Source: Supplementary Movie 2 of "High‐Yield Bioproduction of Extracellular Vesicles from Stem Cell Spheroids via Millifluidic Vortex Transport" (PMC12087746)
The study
The authors circulate spheroids of human mesenchymal stem cells (hMSCs) through a cross-slot millifluidic chip at different flow rates, given as Reynolds number (Re), collect the EVs released, and test their composition and activity.

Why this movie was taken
It is the scratch assay used to test EV function. Confluent human skin fibroblasts in 96-well plates were scratched with a pipette tip, then given serum-free medium alone or with an additive. Bright-field plate-reader images, no fluorescent marker. Eight labelled panels. Top row: FBS 0%, FBS 4%, FBS 10% (serum), sEVs 2D (EVs from serum-starved hMSC monolayers). Bottom row: sEVs 3D (EVs from serum-starved hMSC spheroids), then Re = 208, 313 and 417 (EVs from spheroids stimulated in the chip). EVs were given at 10^9 per mL. The printed clock runs from 0 h to 96 h, with about five distinct time points. Each panel has a scale bar; its length is not stated.

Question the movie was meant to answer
How does the cell-free gap change over time in each medium, and does this differ between conditions?

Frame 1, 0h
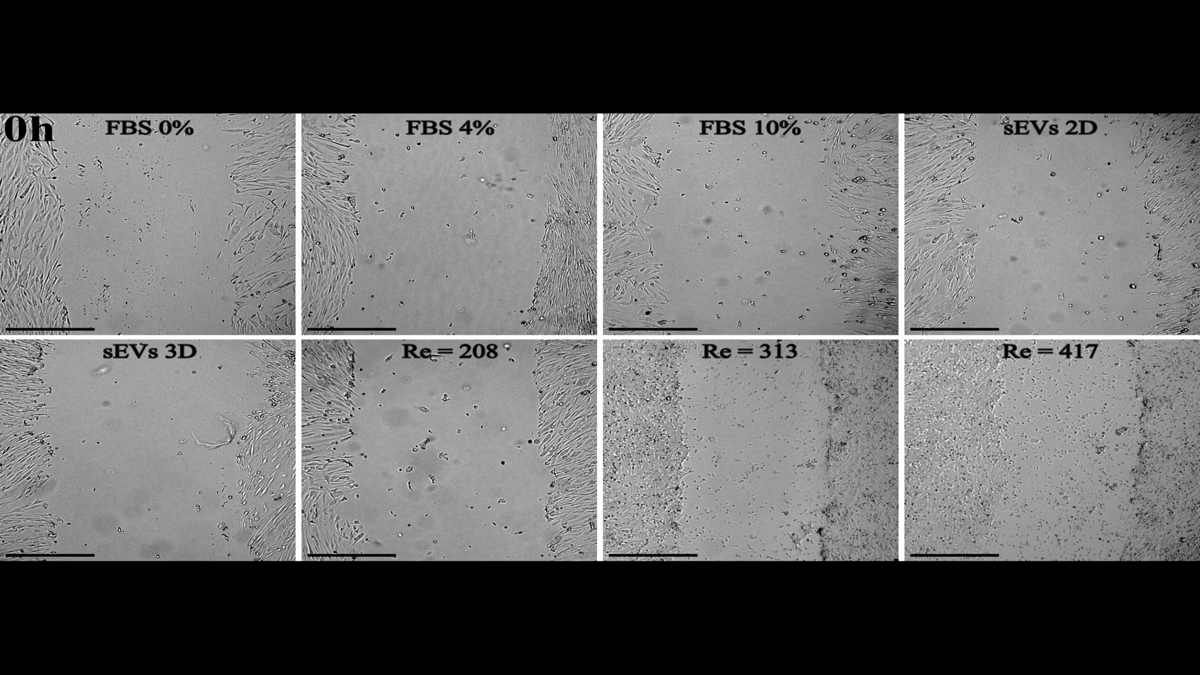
Human dermal fibroblasts in each well have just lost a strip of their monolayer, and a sheet now faces open substrate on both sides. The cells still lie as aligned, spindle-shaped bundles up to the cut, where torn, rounded or retracted cells and a loosened flap in sEVs 3D mark mechanical damage. Only scattered fragments or detached cells lie in the gaps, so repopulation has barely begun.

Fibroblasts freed from neighbours on one side normally polarise, extend actin-driven protrusions and crawl in largely as individuals. Serum promotes this with factors such as PDGF and also drives division, so over 96 h closure can combine migration and proliferation. The 0% wells test what cells do unaided, and the 4% and 10% wells give a serum response. The EV wells ask whether vesicle cargo, probably proteins and RNAs, can substitute for serum, and whether flow stimulation of the parent spheroids changes that potency. In other work, small EVs from bone marrow stromal cells did promote dermal fibroblast migration (PMC12134064).

The starting states are not equal. In Re = 313 and 417 the gaps are roughly a quarter narrower, and granular particles pack the sheets, obscuring the spindle shapes, but only dot the gaps. That step at the cut suggests many were on the cells already and were scraped away with them. They could be debris, aggregates or rounded cells, so closure there must be judged against its own start.

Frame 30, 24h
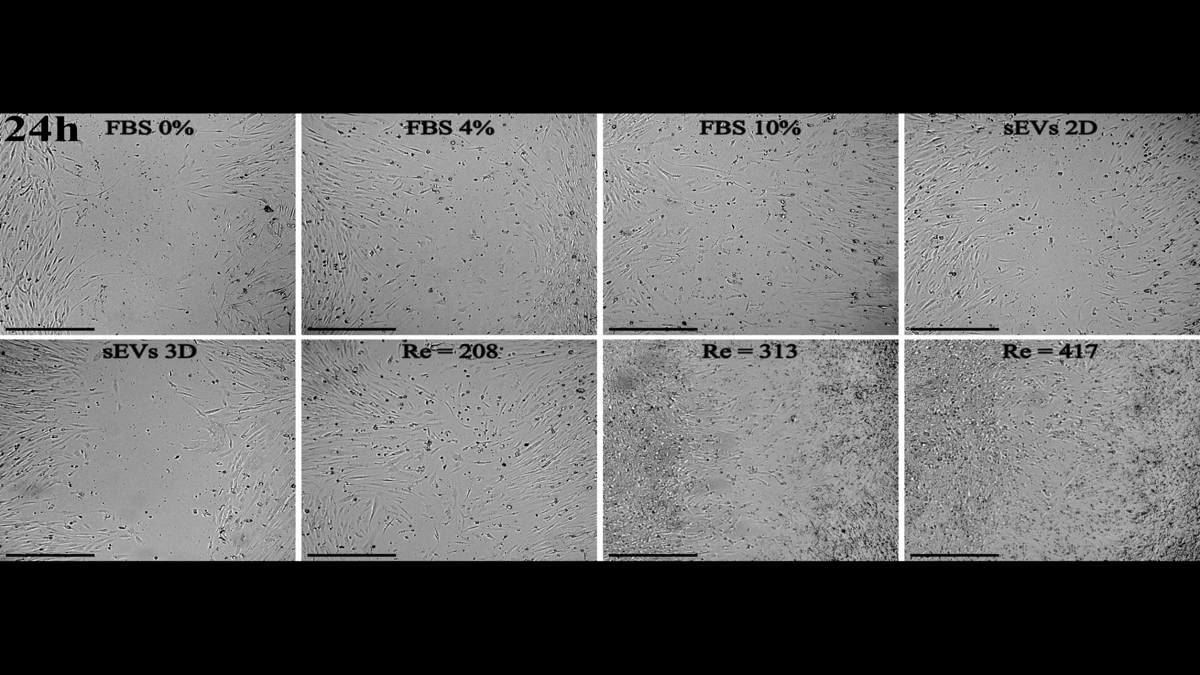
Over the first day the fibroblasts at both cut edges have polarised and crawled into the gap, mostly as separate spindle cells pointing across it, so the sharp margins have become loose fringes. This is probably mainly migration: the invaders are sparse and elongated, and no divisions can be identified. Even unfed FBS 0% cells enter, so lost contact and free substrate seem enough to start movement. Elsewhere, serum-starved dermal fibroblasts likewise closed wounds, but at 11 rather than 28 µm/h (PMC7529912).

The wells now differ. Re = 208 clearly leads: its bare substrate is down to about a third to half of the starting area, as if EV cargo sustains motility. The other particle-free wells keep roughly half to three-quarters. In FBS 10% a few cells reach the middle, FBS 4% and sEVs 2D are sparser centrally, and sEVs 3D is no further on than FBS 0%. Its torn flap has nevertheless flattened back onto the substrate beside the edge.

In Re = 417, spindle cells almost bridge the gap among the particles; Re = 313 is more open. Living fibroblasts therefore lie beneath the granularity, making wholesale cell rounding unlikely, but the narrower starting gaps still favour these two wells.

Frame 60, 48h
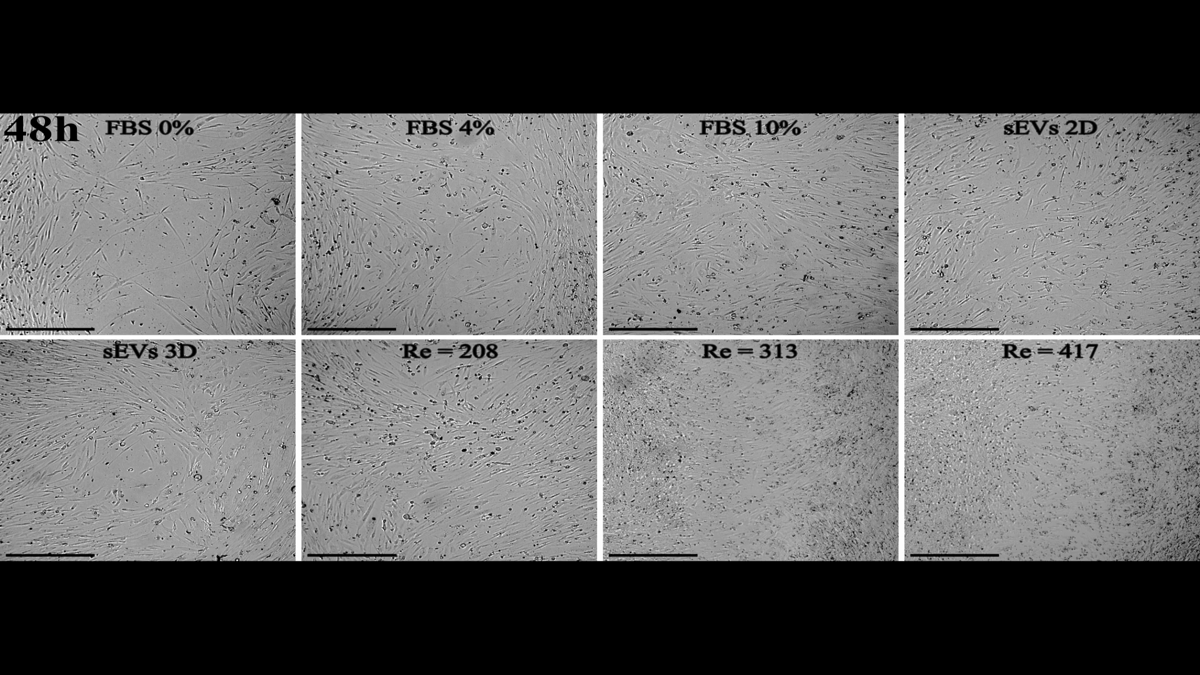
The fibroblasts have moved from invading the gap to linking up across it. In Re = 208, cells from the two sides now form a nearly continuous sheet of aligned, partly swirling spindles, probably because elongated fibroblasts that collide tend to line up with their neighbours. FBS 10% is close behind, with thin patches left near the centre.

sEVs 3D changes most: the wide clear gap at 24 h has shrunk to a small central clearing with cells curving around it. By area it is now about as closed as FBS 10% and ahead of FBS 4% and sEVs 2D, so its early lag did not mean a weak response; recovery from the torn edge or slow-acting EV cargo could explain the delay. FBS 4% and sEVs 2D cells fill in more gradually and leave thin central patches, while FBS 0% cells keep arriving singly as long, thin spindles. Unaided motility therefore persists but recruits few cells.

In Re = 417, spindles now span the gap in parallel, and Re = 313 is also filling, though particles obscure its cells. The granules look fainter than at 24 h, but the whole view of these two wells has softened, so this need not mean clearance. Division may add to closure, especially in serum, but none can be identified.

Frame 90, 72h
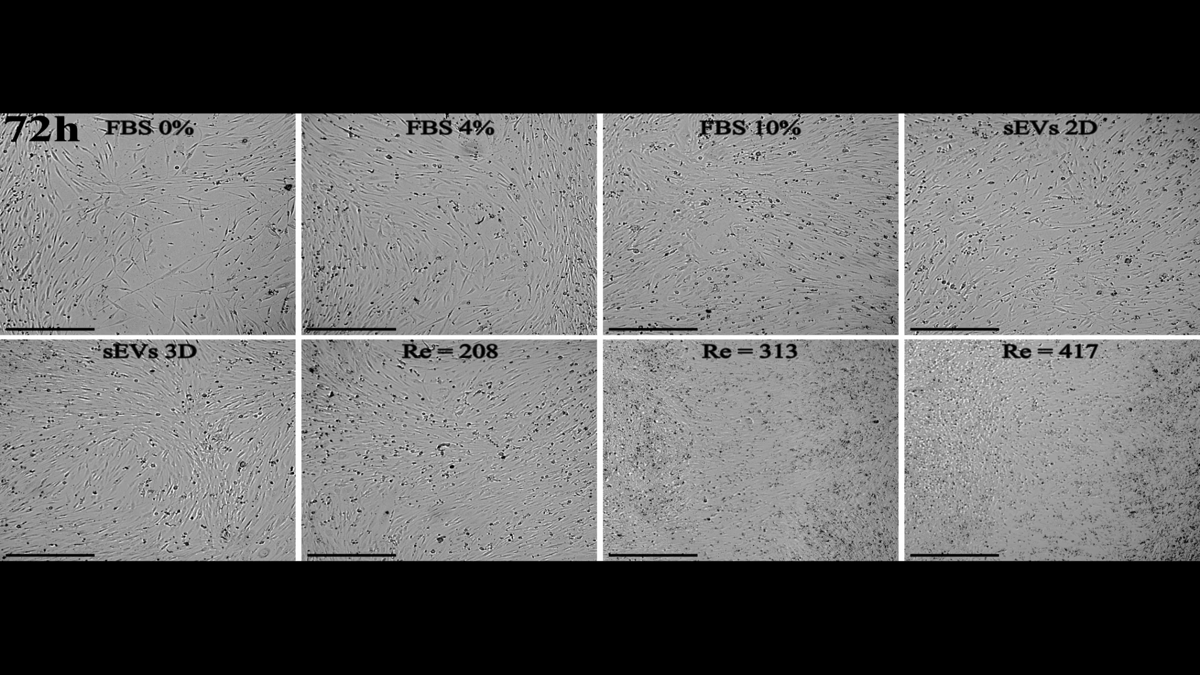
Between 48 and 72 h, most wells shift from closing the gap to packing and ordering the new sheet. In sEVs 3D, fibroblasts fill the last clearing, and their curved streams now meet in a dense, swirling zone with as little bare substrate as Re = 208. FBS 4% and sEVs 2D cells also thicken across their thin centres. Re = 208 changes little, as expected once little free space remains, while FBS 10% still has a small sparse patch.

FBS 0% cells keep advancing and roughly halve their bare area, but as long, thin spindles that touch tip to tip and leave open substrate between them, so this well is now clearly the least filled. They can still move, so they probably lack cell number, consistent with little division without serum, though failing adhesion or survival could also keep them sparse and the frames cannot separate division from recruitment.

Small dark round bodies are increasing on the sheets, most sharply in sEVs 3D, where they about double. They could be dying or detached cells shed onto the living layer, rounded dividing cells or debris, so a filled gap does not prove a healthy sheet.

In Re = 313 and 417, particles remain densest over the original sheets, perhaps bound to cells or matrix, and hide any late gain.

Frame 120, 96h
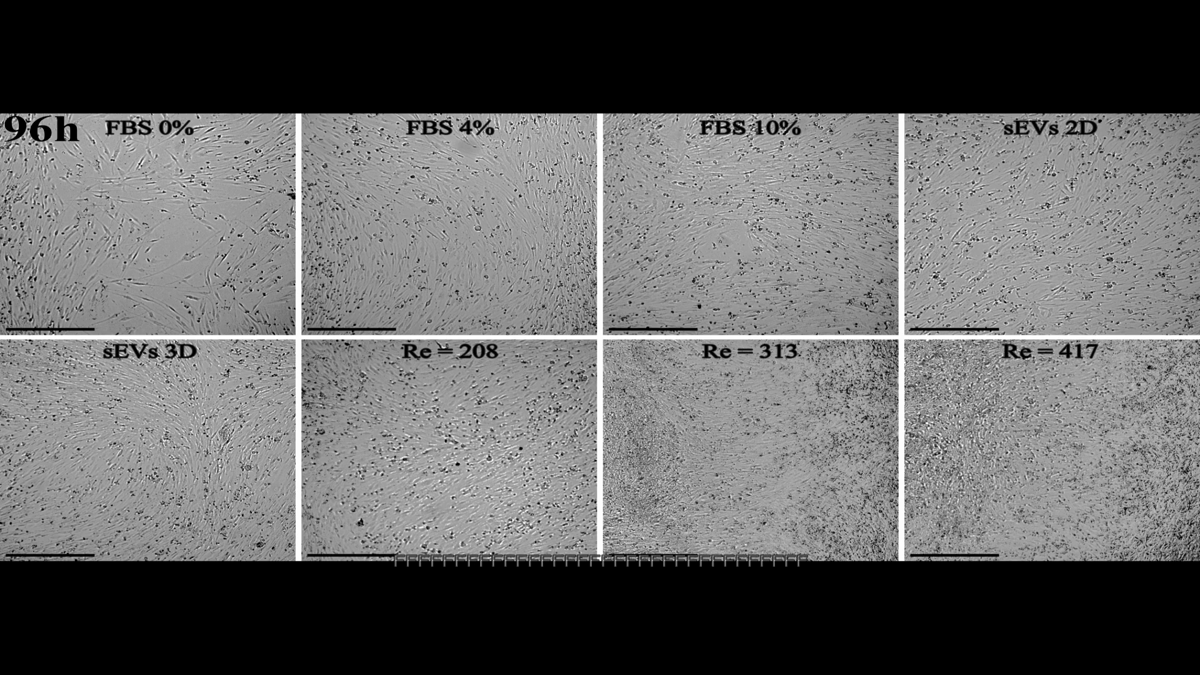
Over the last day the fibroblasts mostly stop gaining ground, and the wells now differ in how well they hold the new sheet. FBS 0% slips back locally: a strand of cells that crossed the lower gap at 72 h has broken up, leaving a wider bare patch with a crumpled cell and a beaded, fragmenting process at its edges, while other bridges persist. Cells in its original sheet also look shorter and more separated. Prolonged serum deprivation has probably weakened adhesion and survival, so lack of numbers alone does not explain the sparse gap.

FBS 4%, sEVs 2D and sEVs 3D keep their gaps populated, and FBS 10% retains only its small sparse patch, so serum or EVs seem to support maintenance as well as entry. Dark round bodies are nonetheless several times more numerous than at 0 h in all six particle-free wells, serum included, so cell turnover or debris is not peculiar to starvation. Re = 208 carries the most. Its sheet stays filled and aligned; cells look brighter and shorter than at 72 h, which could be retraction, but the softer image there makes focus an equally good reason.

In Re = 313 and 417, spindles still cross the gap. Granules stand out again over the original sheets, but about as strongly as at 24 h and together with sharper overall contrast, so steady accumulation is not shown.

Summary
A scratch frees human dermal fibroblasts from neighbours on one side. They polarise, crawl onto bare substrate largely as individuals, then align on contact to rebuild a sheet. At 0 h all gaps are nearly cell-free. By 24 h cells have entered every gap, even without additive, so release from contact and free space seem enough to start movement. Serum or EVs appear to affect how many cells arrive and whether they persist. Re = 208 leads at 24 h and is nearly continuous by 48 h, with FBS 10% close behind. FBS 4% and sEVs 2D fill more gradually. sEVs 3D is as open as FBS 0% at 24 h, but passes FBS 4% and sEVs 2D by 48 h and is filled by 72 h. FBS 0% cells bridge the gap sparsely by 72 h and lose some ground by 96 h, probably through failing adhesion or survival. Dark round bodies, perhaps dead cells or debris, multiply in all six particle-free wells. Re = 313 and 417 spindles also cross their gaps, beneath dense particles. Migration probably dominates early; any contribution from division is unresolved.

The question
The movie answers partly. Gaps fill mainly between 0 and 48 h, and closure differs between conditions. At 24 h Re = 208 has about a third to half of its bare area left, against roughly half to three-quarters in the other particle-free wells. At 48 h Re = 208 leads, FBS 10% and sEVs 3D follow, and FBS 4%, sEVs 2D and FBS 0% are behind. FBS 0% separates clearly only from 72 h, when the others are nearly filled, and it partly reopens at 96 h. The effect of Reynolds number is not settled: Re = 313 and 417 start with gaps about a quarter narrower, and particles obscure their cells. With one field per condition and unequal starts, close rankings need replicate measurements normalised to 0 h gap width.

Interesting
First, particles in Re = 313 and 417 are dense up to the scratch edges at 0 h, sparse in the gap, and still mark the old sheets at 96 h, although cells have crossed. They may have been present before scratching, or may bind established matrix or older cells; either would complicate attributing closure to EVs. Their apparent density falls after 24 h and returns at 96 h along with image contrast, so growth is not shown. Image before scratching and after EV addition, stain for DNA, lipid and microbes, and include cell-free wells.

Second, sEVs 3D starts late, then closes most of its gap between 24 and 48 h. EV cargo might act slowly, perhaps by changing gene expression, or the damaged edge, whose torn flap settles back by 24 h, may have needed recovery. I have low confidence from one well. Use uniform wounds, frequent imaging, and division blockade.

Third, dark round bodies increase several-fold by 96 h even in serum, and Re = 208, the fastest to fill, carries the most. Fast closure may not mean better survival, or fast-filling wells may simply hold more cells and shed more; Re = 208 also started with more such bodies. The increase is clear, their identity unknown. Stain for viability and caspase activity, count nuclei, wash before imaging, and acquire focal stacks.

